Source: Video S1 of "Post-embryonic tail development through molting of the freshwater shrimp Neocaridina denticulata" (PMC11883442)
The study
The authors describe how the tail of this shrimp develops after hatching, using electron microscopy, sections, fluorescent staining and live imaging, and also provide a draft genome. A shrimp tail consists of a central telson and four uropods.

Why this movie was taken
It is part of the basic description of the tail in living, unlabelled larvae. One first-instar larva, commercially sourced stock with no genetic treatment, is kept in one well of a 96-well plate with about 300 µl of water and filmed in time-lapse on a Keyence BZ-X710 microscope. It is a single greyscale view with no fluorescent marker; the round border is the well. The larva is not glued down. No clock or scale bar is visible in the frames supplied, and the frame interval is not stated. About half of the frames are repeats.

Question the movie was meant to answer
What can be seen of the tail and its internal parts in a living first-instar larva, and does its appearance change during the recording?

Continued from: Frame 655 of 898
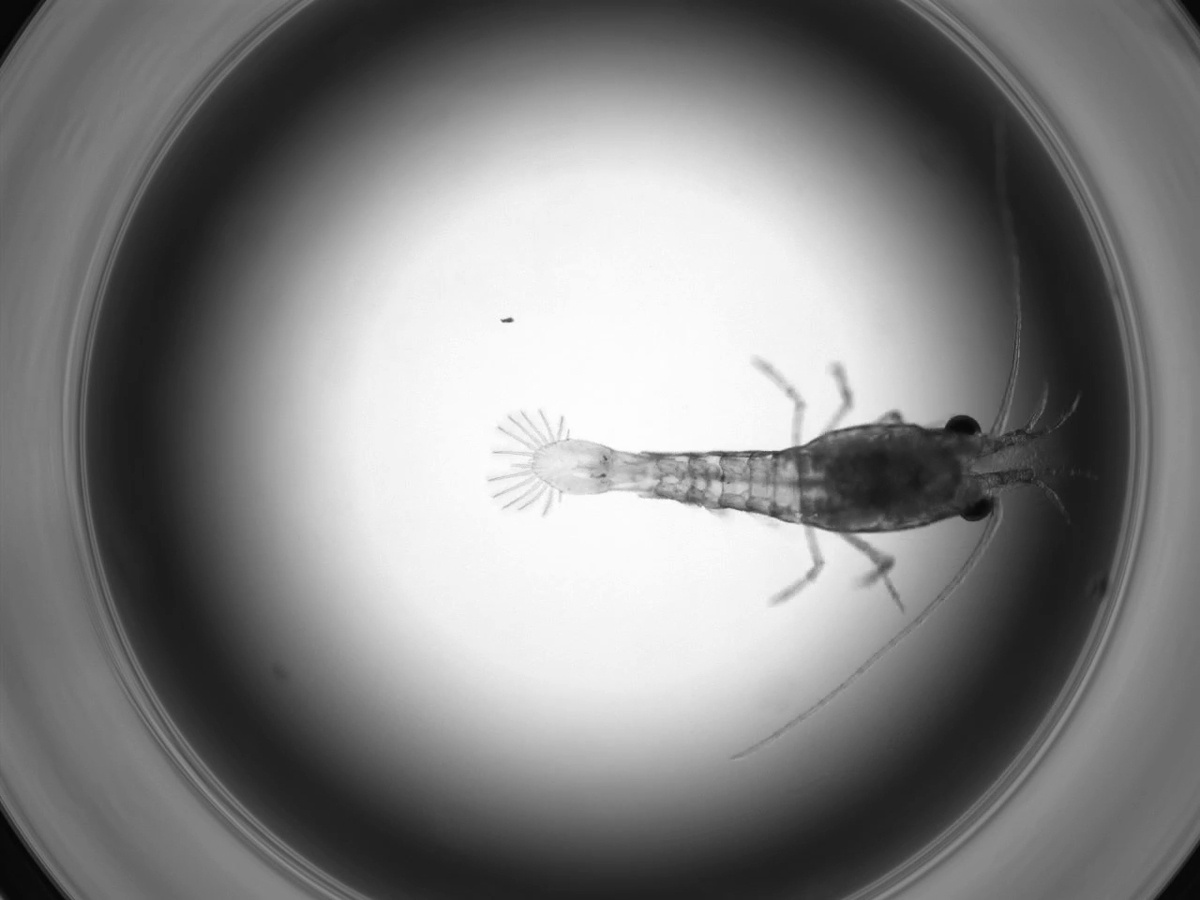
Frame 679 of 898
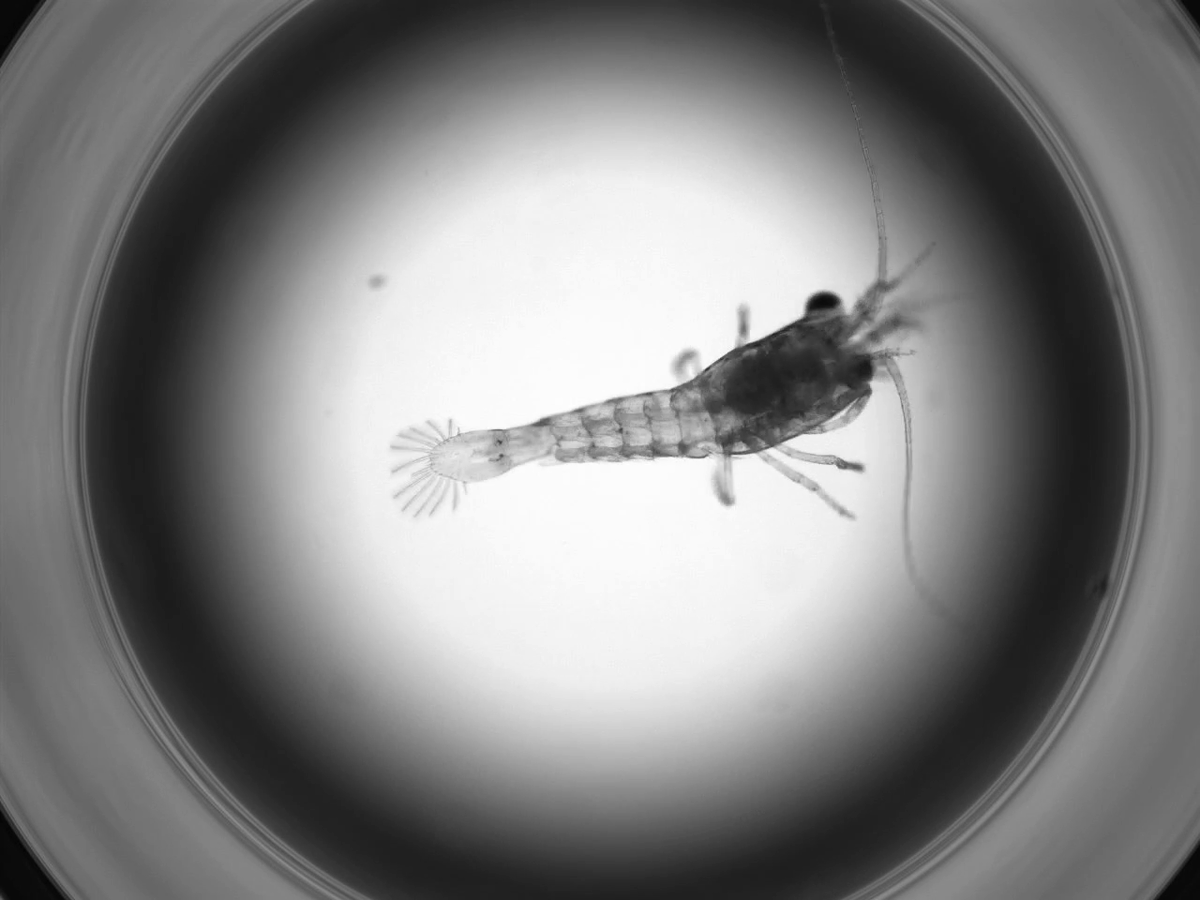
The larva paddles against the wall, then backs away, ending with its thorax turned at an angle to its abdomen. It moves forward with fringed pleopods out on one flank and dark limb bases across the rear abdomen; a paired set then spans mid-abdomen as the heading swings. It is already retreating while limbs are still out and the tail blurs, but it keeps backing through the last two views with pleopods tucked and legs refolded. Backward stepping is therefore likely, although coasting or unseen strokes could contribute. A suspended particle drifts tailward through the whole interval, beginning before the retreat, so its motion says little about how the larva backs up.

The final roll partly hides one eye and exposes folded limbs beside the mouth. Crustacean abdominal joints hinge mainly up and down, so bending in a rolled animal could look like this sideways kink; probably it is a turning posture, not a tail flip.

Sharp again, the telson keeps its oval plate, separate setae and paired basal pigment spots, and no uropod outline is resolved.

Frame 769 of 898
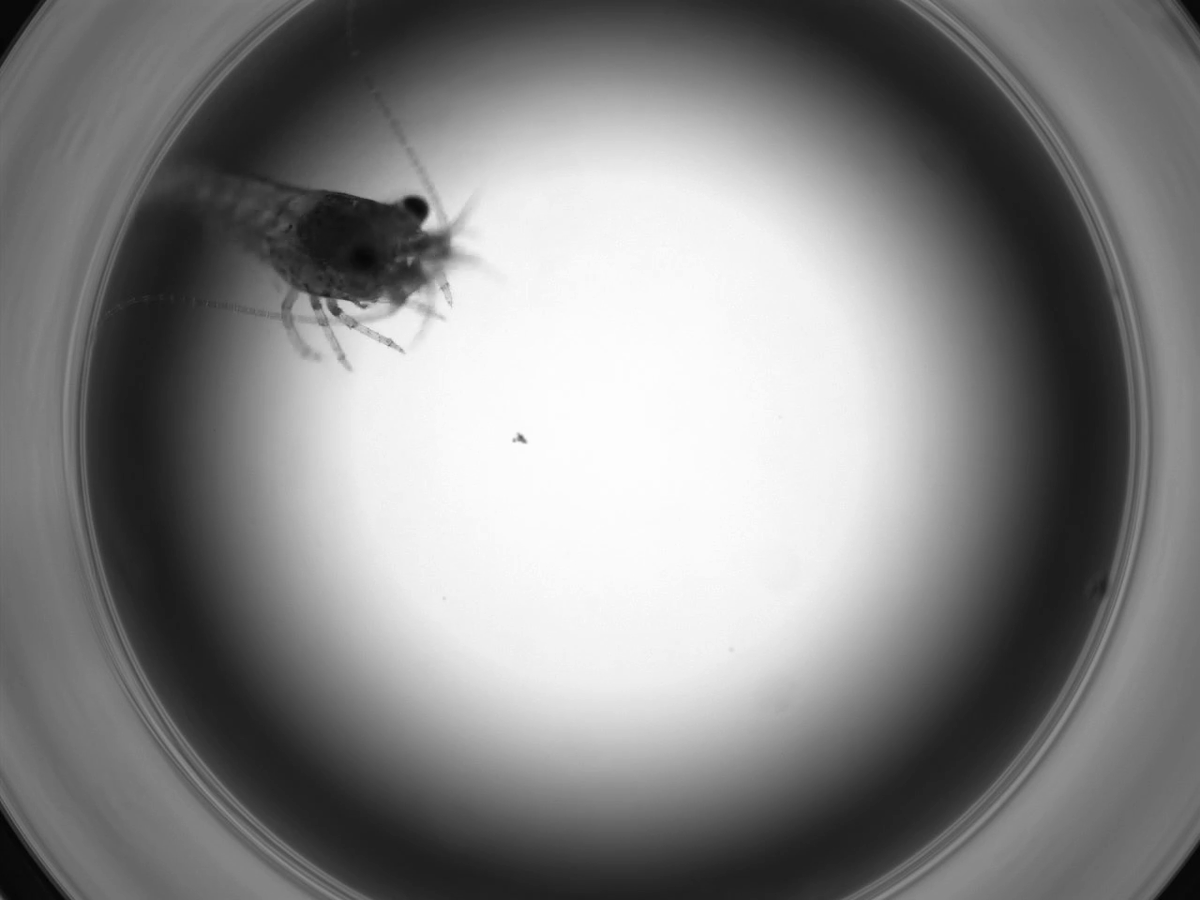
The larva completes its turn, makes a second trip around the wall, and flexes its tail sharply as it sets off. The thorax-abdomen kink is gone once its head has swung to the new heading, supporting a turning posture. Dark limb bases cross the abdomen during this swing, so the pleopods probably powered it. After a brief stand with legs spread, it heads along the wall and rolls onto its side, pleopods hanging and the telson sharp but nearly edge-on, its setae gathered into a narrow brush. In the next two views the abdomen is shortened and the telson stands across its end, first as a dark cap and then as a thin bar with the setae edge-on. The last joints have therefore folded steeply, the clearest tail flexion so far. The tail then lies in line again, defocused, and the animal has moved on headfirst, so this was probably a steering or righting stroke, although a flip between images is possible.

The whole body blurs as it lifts off the floor, and it next reappears farther round the wall. It creeps on there with one antenna held ahead along the wall, which strengthens touch guidance. It then pivots over several images, head staying near the same place, to face the open water. It ends rolled, legs exposed on one flank.

The telson was last sharp while edge-on, still a thin single plate, and no uropod outline is resolved. Its later loss reflects the shaded, partly cropped rim and defocus, not molting.

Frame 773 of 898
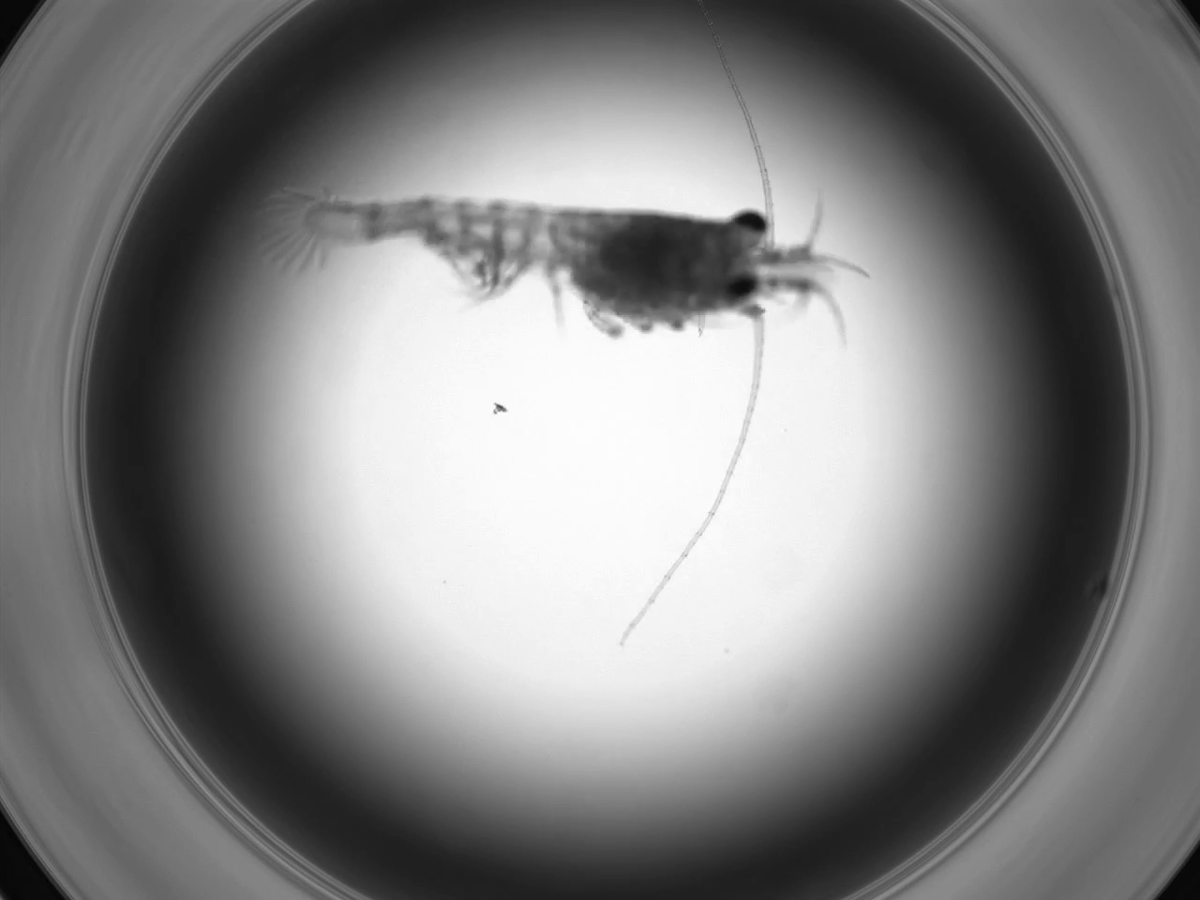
The larva pushes off from the wall and swims headfirst into open water on its pleopods. It first levels from its roll as the whole trunk moves forward, the sharp abdomen showing segment borders and the midline line, with only small limb tips along one flank. It then moves well clear of the rim and rolls again, exposing a cluster of pleopods, while the trunk softens but the trailing antenna stays sharp, so the body has probably risen off the floor. The legs fold close beneath the thorax, which would reduce drag.

The front pleopods slant tailward and the rear ones headward, so they converge at their tips: neighbouring segments are at different stroke phases in a single view, the clearest evidence yet for a lag, though still not its direction. The antenna that lay back along the flank swings out sideways, perhaps to widen touch sensing.

The telson reappears as one plate fringed with setae, confirming that the rim had hidden it. No uropod outline is resolved.

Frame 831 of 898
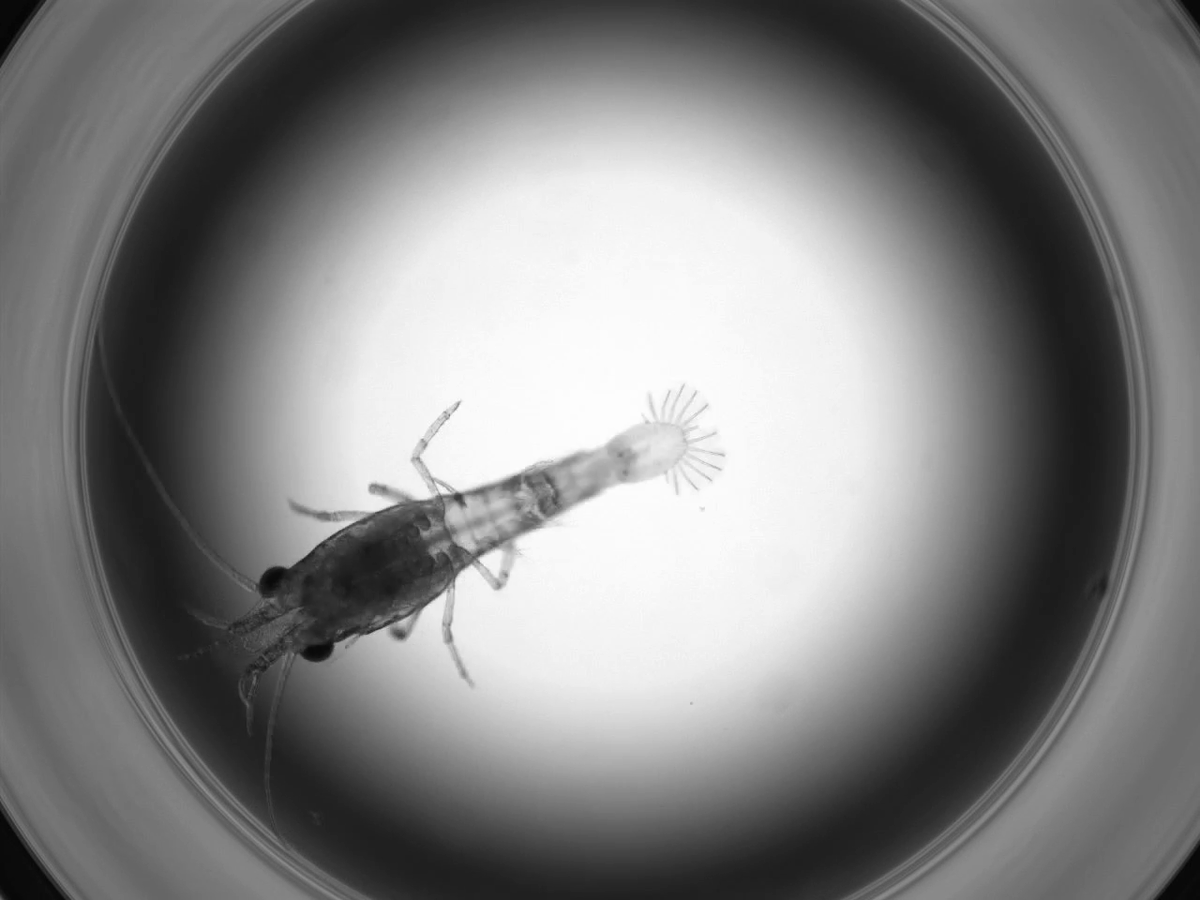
The larva carries its swim into a third long circuit of the well, bending its abdomen as it goes. It crosses open water, follows the far wall round and stops on its legs facing the wall on the side it set out from. Early on it rolls fully onto its side, with pleopods hanging below an abdomen that arches smoothly over several segments. Forward swimming therefore tolerates flexion spread along the trunk, not only at the thorax-abdomen joint as I suggested. The abdomen later curves beside the wall, probably a flexor-extensor adjustment for steering, since the head leads at each new position.

The side view separates the pleopods. In several views the rearmost limb points tailward or straight down while those ahead still reach headward, and in one the angle changes step by step along the row; in another view all point headward together. A rear limb that starts its power stroke first would give this, as in the tail-to-head sequence of mantis shrimp (PMC10303694), but a rear limb returning last would look the same in stills.

In profile the telson narrows to a thin blade, as a paddle flattened top to bottom should. Such a plate could resist pitching and push water during flexion. Defocus hides any layers within it.

After landing, the larva swings its tail clear of the rim. One dark pleopod band with fringed tips remains mid-abdomen while the legs spread. The sharp telson is still a single oval plate with separate setae and basal pigment; no uropod outline is resolved.

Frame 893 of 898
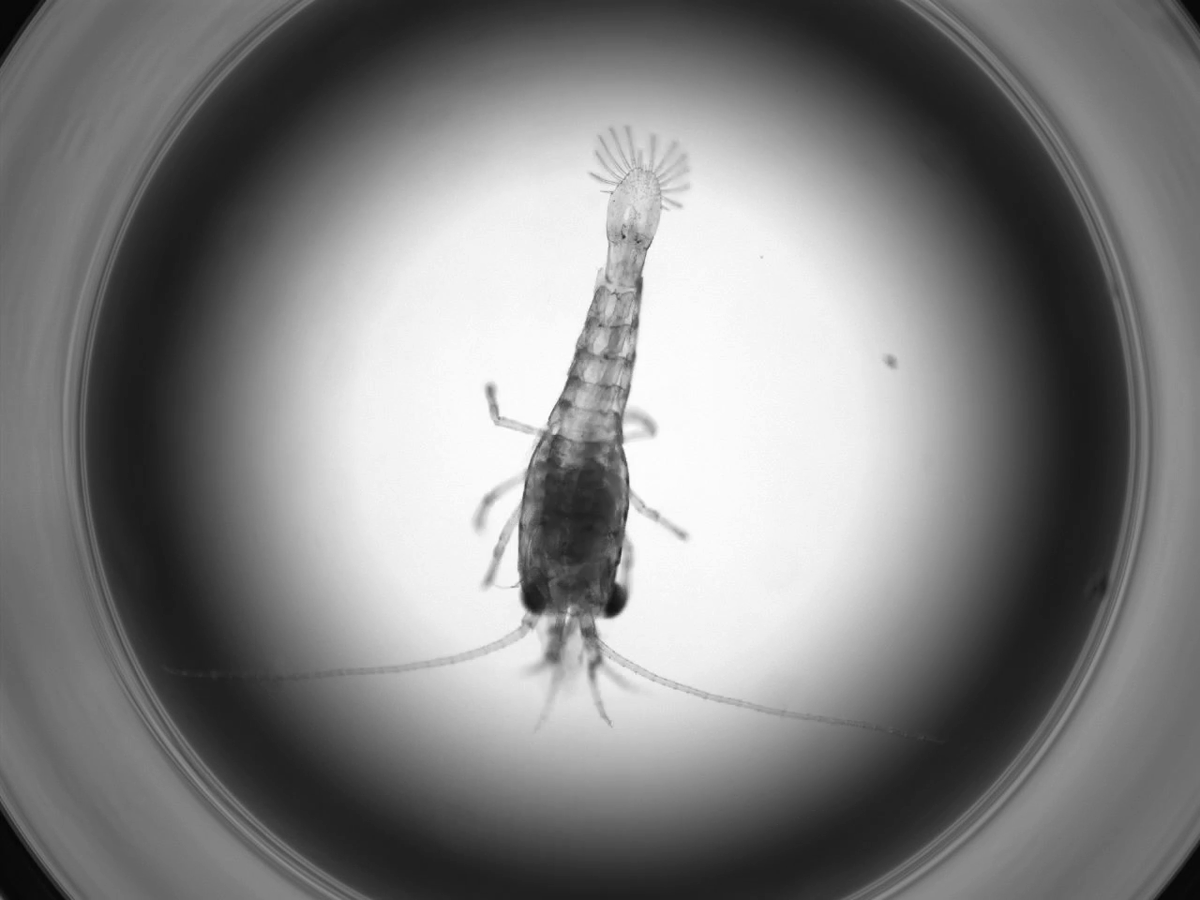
The larva turns along the wall, paddles in two more bouts, then retreats into open water. It first tucks its pleopods and stands, then rows while its rear body tilts out of focus. With pleopods tucked again it swings to a new heading, then rolls and exposes fringed limbs on one flank. Finally it shifts tailward with pleopods tucked, legs spread and abdomen straight, by more than half a body length over the last two images. That is among its largest moves between images, matched by few of its swimming bursts, so stepping alone is not clearly favoured; a brief flexion, reversed limb strokes or rebound from the wall between images would do as well. A suspended particle hardly moves during this retreat, which argues against strong stirring, though it lies well to one side. The antennae now reach out to both sides, widening the touch field.

In the sharp view, small points flank the narrow last abdominal segment. They lie ahead of the telson, so they are probably side-plate corners of the preceding segment or tucked pleopod tips, not uropods. The telson is one plate with separate setae and paired basal pigment. In this interval posture and focus changed, but tail form did not visibly change; hidden uropod development cannot be excluded.

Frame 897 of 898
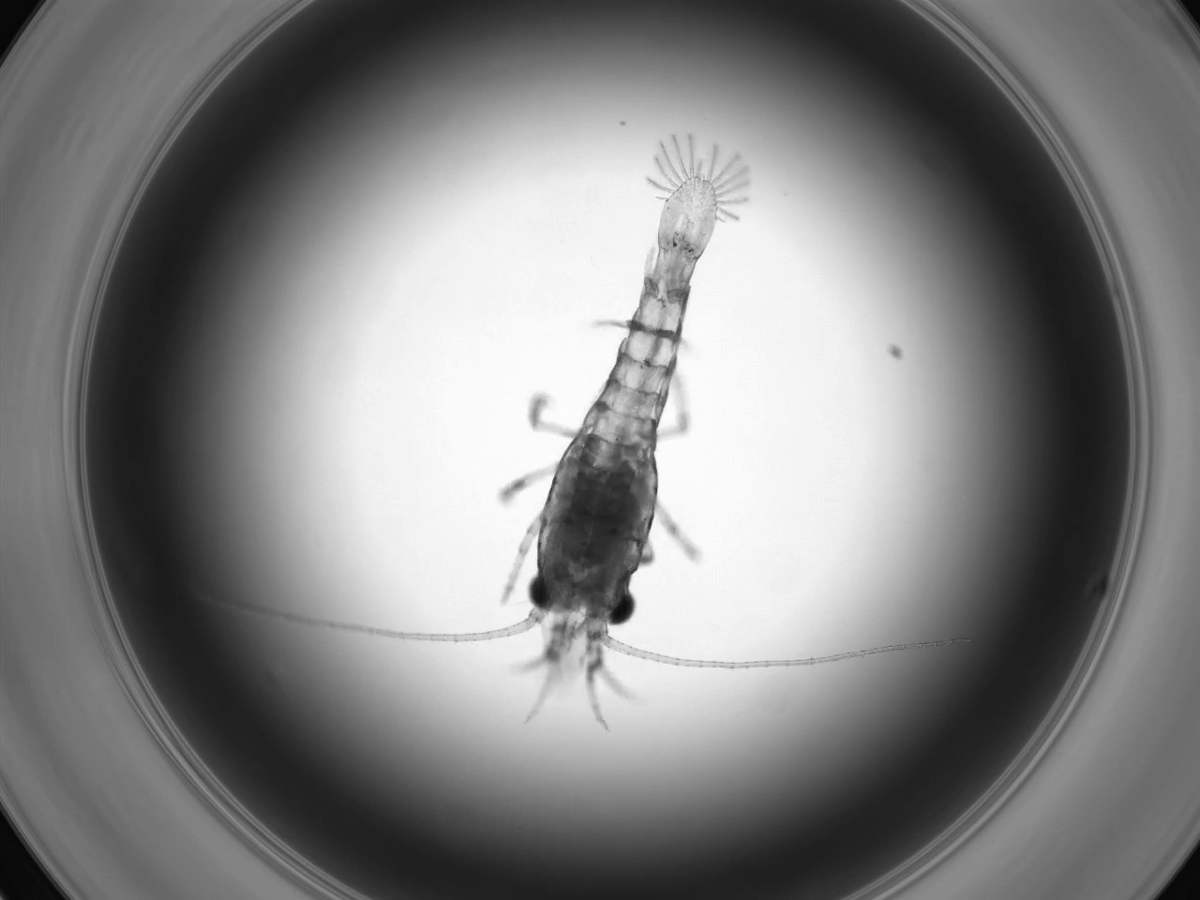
The larva ends its retreat and pushes forward again, the pleopods restarting while the legs remain spread. It first shifts slightly farther tailward, under a tenth of a body length, with pleopods tucked and legs refolding, including a rear leg that straightens and later bends. Backward stepping could account for this small move, though not necessarily for the larger retreat before it. A rear pleopod pair then projects as one dark bar while the segments ahead stay pale; the body is by then slightly headward and at a new heading. Starting at one rear segment would fit a tail-to-head wave, but one view cannot establish it.

Both antennae swing tailward during the retreat, when drag should push them headward, so their basal muscles probably drive the sweep.

A pale flap beside the last abdominal segment reaches farther back as dark limb bases appear just ahead of it, favouring a tucked pleopod tip over the side-plate corner I suggested. The sharp telson keeps its oval plate, setae, marginal marks and basal pigment; no uropod outline is resolved.

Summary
This first-instar larva moves with two limb systems while its tail remains a single fringed paddle. The thoracic legs support it and may step, while the pleopods row in left-right pairs. Frame interval is unknown, so times are frame numbers.

Until about frame 573 the larva alternated stands with short paddling bouts near one wall, often shooting back from the wall afterwards, with long stands at about 253–295 and 537–557. Its abdomen bent out of focus at 511–515 and extended by 521, and bent again at 589 and 633 as it travelled around the well to the far side by 655. It backed off and kinked its body by 679, folded its telson steeply at 719–721, and made further trips by 769 and 831. It ended with a fast retreat of over half a body length (889–893), then restarted its pleopods (897).

No complete tail flip was resolved, though one could fall between frames. The telson probably steadies the body and would push water during flexion. It kept the same form throughout; apparent changes followed focus, roll and pitch.

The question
The movie answers this partly. The external tail is clear at frames 205, 385, 871 and 893: one oval telson with fourteen resolved setae, seven a side, one beside the midline much shorter than its partner, plus marks at their bases and probable pigment cells near the telson base. The span between the outermost setal bases varies by less than a tenth and without trend (205–893), and no molt occurs.

Inside, fine lines converge from the setae, and tissue reaches right up to the setal bases. No uropod bud is identifiable. The companion Video S2 shows what later stages look like in this set-up. It has the same short seta, so it is almost certainly the same animal later. Its early frames show dark bands along both sides of the telson and tissue withdrawn from the setal fringe; it then sheds its cuticle and emerges with a lobed tail fan. Neither sign is visible here, so this movie probably precedes visible premolt separation, although thin or transparent primordia could be missed. Without a known duration, the stability gives no developmental rate.

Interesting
1. Neighbouring pleopod pairs occupy different stroke phases, most clearly from the side at 773–785, where the rearmost limb often points tailward while those ahead still reach headward; left and right limbs often project together. Lagged segmental rhythm circuits, as in crayfish (PMC3240174), could smooth thrust. I am confident of the lag. The tail-to-head order of mantis shrimp (PMC10303694) fits but is not shown. High-speed side-view filming would give direction; recording from isolated abdominal ganglia would test whether the lag arises centrally.

2. The larva backs away from walls repeatedly with a straight abdomen. Near 679 slow backing with pleopods tucked fits stepping, but retreats of a quarter to a third of a body length per image (9–11, 439–441, 889–893) are as large as fast swimming moves and need another explanation, such as reversed strokes or a brief flexion. Confidence is moderate for stepping near 679, low elsewhere, and low for touch-guided wall-following. Fast filming from below would separate these; shortening the antennae would test touch.

3. Lines run from the setal bases into the telson (193, 385, 871). They could be epidermal cords, sensory processes or early replacement setae. I am unsure which, but because the tissue has not withdrawn from the setae, late premolt looks unlikely. High-magnification imaging from here to the molt, with cuticle and neuronal staining, would separate them.

